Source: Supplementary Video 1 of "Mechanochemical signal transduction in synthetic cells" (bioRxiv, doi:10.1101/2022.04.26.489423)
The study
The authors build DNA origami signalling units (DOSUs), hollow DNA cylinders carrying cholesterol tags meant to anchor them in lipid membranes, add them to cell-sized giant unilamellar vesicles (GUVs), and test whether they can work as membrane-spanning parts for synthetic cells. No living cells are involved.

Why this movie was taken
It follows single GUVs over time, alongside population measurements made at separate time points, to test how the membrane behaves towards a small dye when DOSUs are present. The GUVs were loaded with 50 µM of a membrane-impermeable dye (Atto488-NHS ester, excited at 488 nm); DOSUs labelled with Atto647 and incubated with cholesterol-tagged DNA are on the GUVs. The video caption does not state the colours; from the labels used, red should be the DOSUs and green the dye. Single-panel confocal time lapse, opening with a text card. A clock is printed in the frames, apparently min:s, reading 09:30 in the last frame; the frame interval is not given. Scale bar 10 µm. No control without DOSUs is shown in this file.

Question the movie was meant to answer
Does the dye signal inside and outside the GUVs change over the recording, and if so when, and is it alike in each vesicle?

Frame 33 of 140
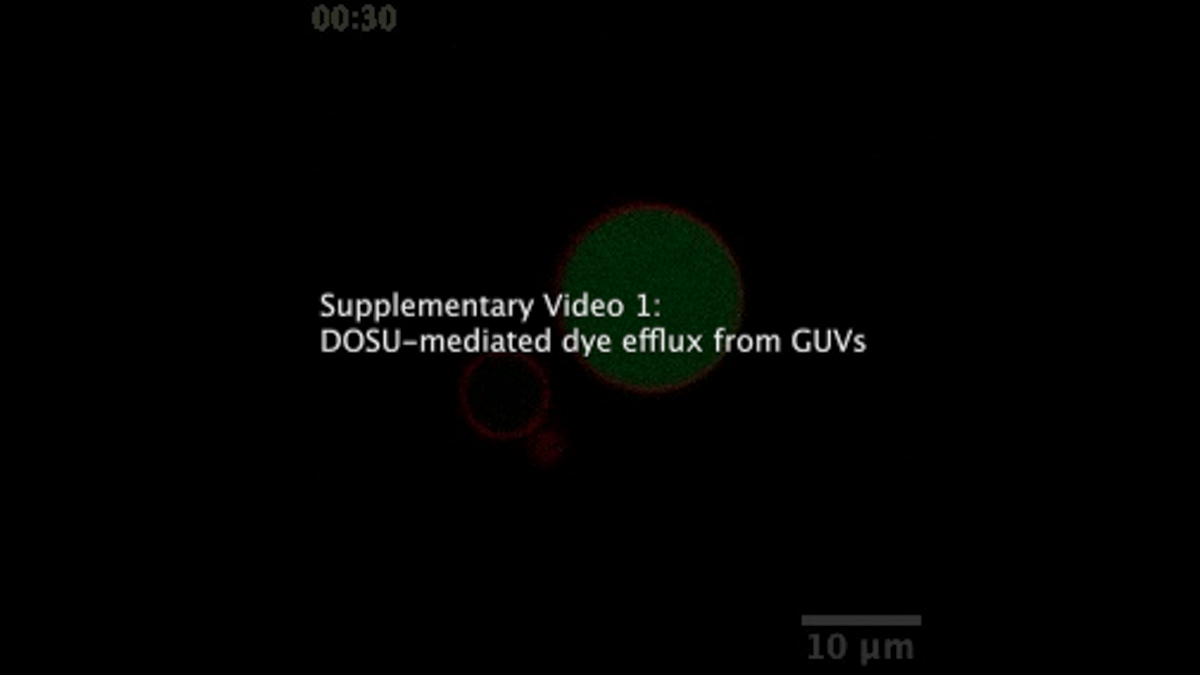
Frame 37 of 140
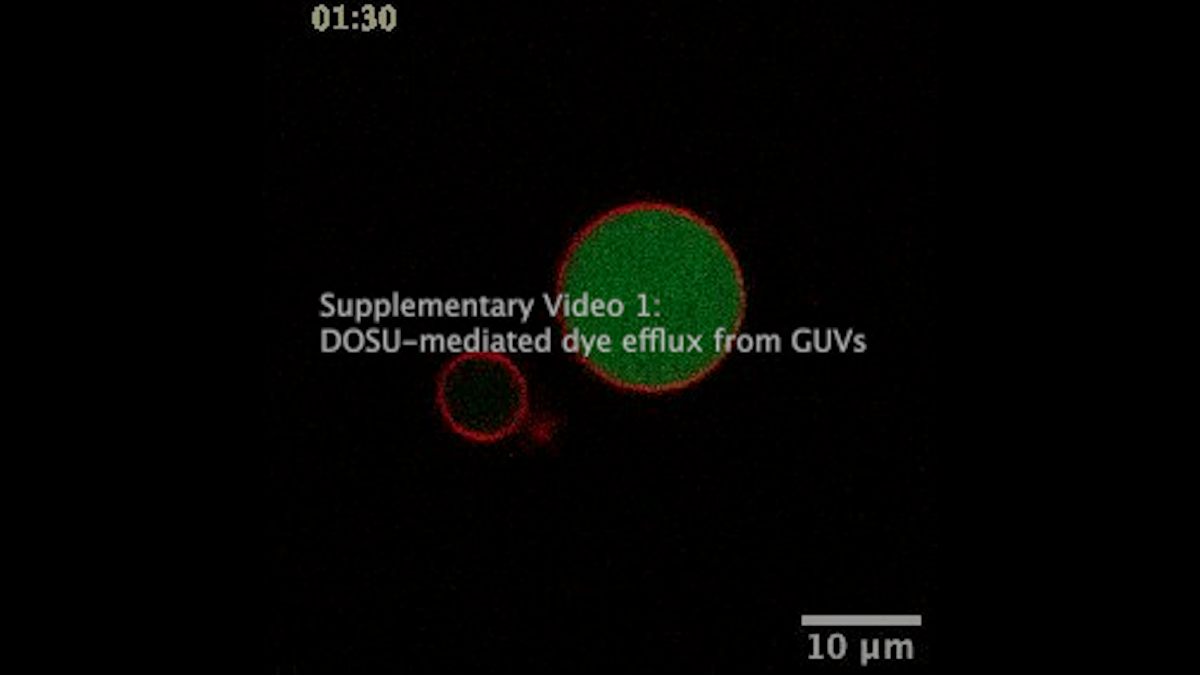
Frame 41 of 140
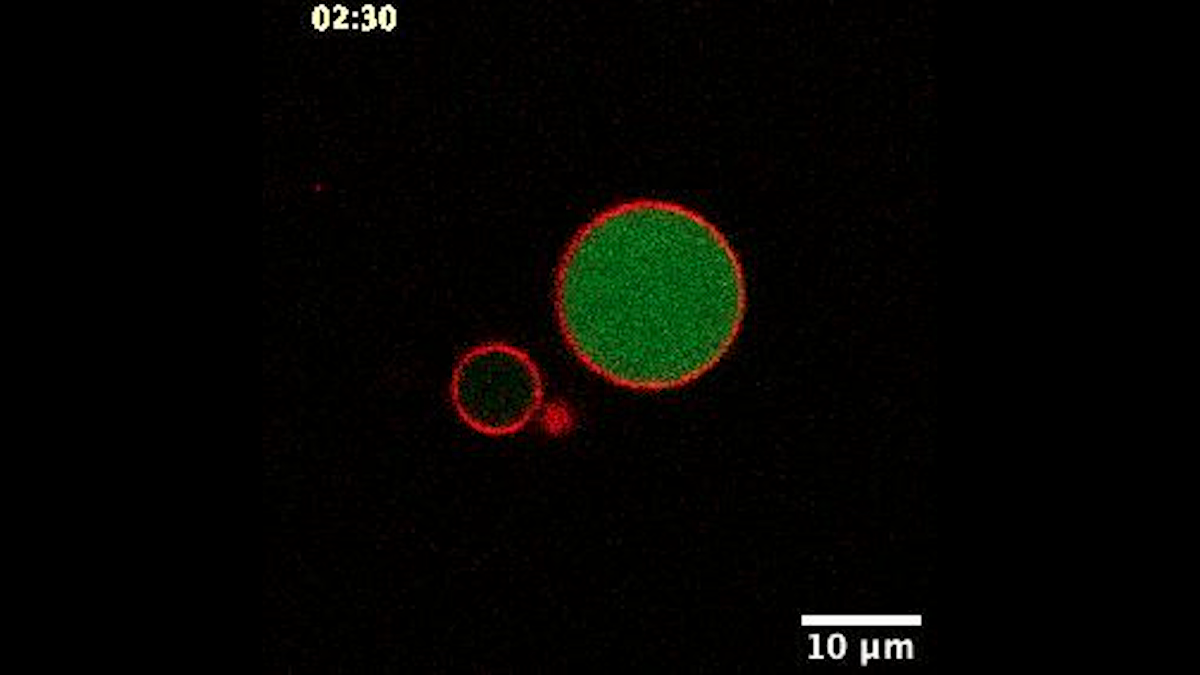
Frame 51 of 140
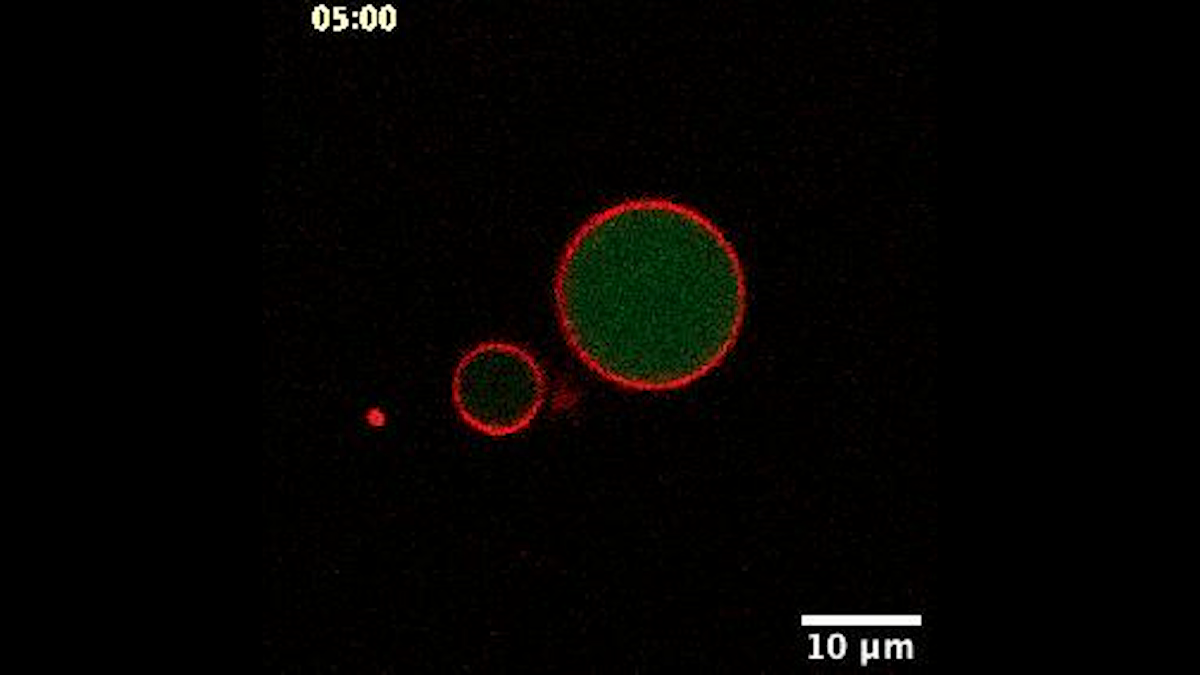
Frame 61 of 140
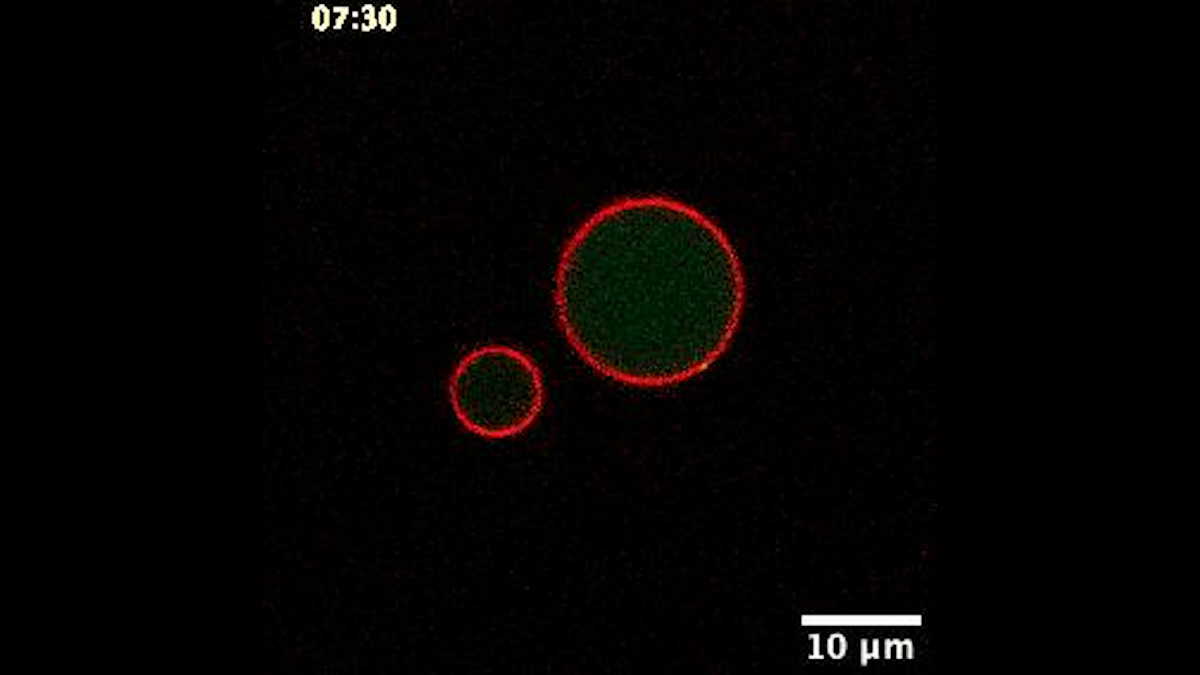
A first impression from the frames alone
Dye retention follows vesicle size across three DOSU-coated vesicles, but size alone may not explain it. Seen: all three membranes carry Atto647. The roughly 15 µm GUV starts full of Atto488, the roughly 7 µm GUV is faint from the first visible frame, and the 3-4 µm vesicle looks empty when in focus. Established: at equal pore density the leak rate scales as surface over volume, so the smaller GUV should empty about twice as fast. Inference: if both GUVs were loaded alike and began leaking together, a smaller GUV already below about 5% means the larger one was already near a quarter of its loading at 00:30. The alternatives are more conducting DOSUs on small vesicles, an earlier insertion event, or poor loading. These make different predictions that this movie does not separate.

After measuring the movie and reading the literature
Small vesicle was dim throughout; size effect unproven
In this movie only one of three DNA-pore-coated vesicles, the largest, is seen losing dye; the middle one stays equally dim in all 15 frames that can be measured well, so the movie cannot show that small vesicles leak faster, and the paper's own plot shows vesicles starting to leak at widely different times.

Three tests that a size rule needs cannot be run on this file: images before DOSU addition, a dye calibration, and many vesicles of known diameter. What follows is limited to three vesicles in one movie.

The movie has 19 time points; the rest is a title card and a repeat, and the first four are dimmed by a cross-fade. After fade correction the 15.4 µm GUV loses lumen dye close to a single exponential, time constant 2.3-3.6 min depending on the fitting window, from 172 to 20 grey levels. The 7.2 µm GUV does not change: 16.1 ± 0.7 over 15 reliable points, slope 0.02 ± 0.09 per min; a decay of 2 levels or more would have been recovered. The tiny vesicle shows no detectable dye but is too small to read cleanly. So the first reader's ordering at the start is seen, but only one of three vesicles has a measurable leak rate, and no rates can be compared.

The small GUV could have emptied earlier, or never held much dye, and it could even be sealed. Its level is compatible with the large GUV's end point, but that end point is fitted anywhere from 10 to 17, so I do not use it as proof of emptying. All three membranes carry Atto647, with similar rims on the two GUVs; that shows binding, not insertion.

The reader's sum is correct, but it assumes equal loading and a common start. With the measured bound, the large GUV would have been at only 2-6% of its loading at 02:30, after 8-12 min of earlier leakage. Without calibration this stays possible. Supplementary Fig. 11 makes it less likely: onsets scatter over 300 min and many GUVs never leak, although about five or six traces do fall from time zero. Such spread can swamp a twofold surface-to-volume effect. I put earlier independent emptying at 45%, low loading at 40%, and size alone at 8%. Bleaching is not controlled in this file.

The source plots this heterogeneity, normalised and without diameters. The nearest size test, on another origami pore, reports a lag, then exponential influx, and states that larger vesicles typically fill faster, with pore number scaling with area. Uneven loading is known in another preparation. The other two movies do not test leakage.

Verdict: unequal dye content between neighbouring vesicles is real; a size rule is untested; the unequal leakage is already in the source's Supplementary Fig. 11.

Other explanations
(1) Size alone (equal pore density, equal loading, common start): about 8%. The reader's arithmetic holds for 5% (0.05^(1/2.13) = 0.245). With the measured bound (0.8-3 levels) the large GUV would be at 2-6% of its loading at 02:30, full loading would be about 1400-4400 display units, and leakage would have begun about 8-12 min earlier. Not excluded without calibration; some traces in Fig. 11 do start at time zero. This sum takes the small GUV's floor as background.
(2) More conducting DOSUs on small vesicles: about 5%. Rim Atto647 is similar, but binding is not insertion.
(3) Focus or display artefact for the size ordering: about 2%. Rims stay in focus; a small-GUV-sized ROI in the large GUV reads 93.5, 36.1, 20.5, as the full ROI does.
Separate question, photobleaching as an appreciable share of the large GUV's decay: about 10%. No control in this file. Many GUVs in Fig. 11 keep about 0.75-0.9 for 300 min, but the light dose is unknown, and their slow decline may itself include bleaching.

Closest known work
Nearest: PMC5036142 (opened, passages read), Nat Commun 2016, hydrophobically modified origami T pores on GUVs. Same: single-GUV dye transport, lag then exponential kinetics, and vesicle size tested. Differs: influx, another pore. It says larger vesicles typically fill faster, and that rate normalised to a single pore scales with membrane area. The normalised result is what equal density predicts; the stated faster filling of larger vesicles runs against a small-leaks-faster picture.
PMC6906287 (opened, passages read): 9 nm DNA nanopore, rapid single-frame influx into single GUVs over 8 h; no size relation in the passages read.
PMC10127275 (opened, passages read): uneven GUV loading and ghosts; different preparation (phase transfer) and cargo (streptavidin).
Left as new: nothing established. Source Supp. Fig. 11 already shows unequal leakage; a size rule for DOSUs is an untested question.

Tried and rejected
Frames 33-39 at face value: rejected, cross-faded, and the automatic circle fit failed there; refitted and fade-corrected, still unreliable for dim signals. Hidden decay in the small GUV: none above about 0.8 levels. Shared floor as proof that the small GUV had emptied: withdrawn, because the fitted floor of the large GUV ranges 10-17 with window. Start lag of the large GUV: none seen. Change in its local rate (0.28 to 0.46 per min) near 02:30-04:30: depends on the assumed floor and the end of the fade, not pressed. Red cross-talk as the source of the lumen floor: too small (lumen red 6-9 with green 16; rim red 150-167 with green about 24). Rise in rim red, about 10-20%: display partly saturated, not pressed.

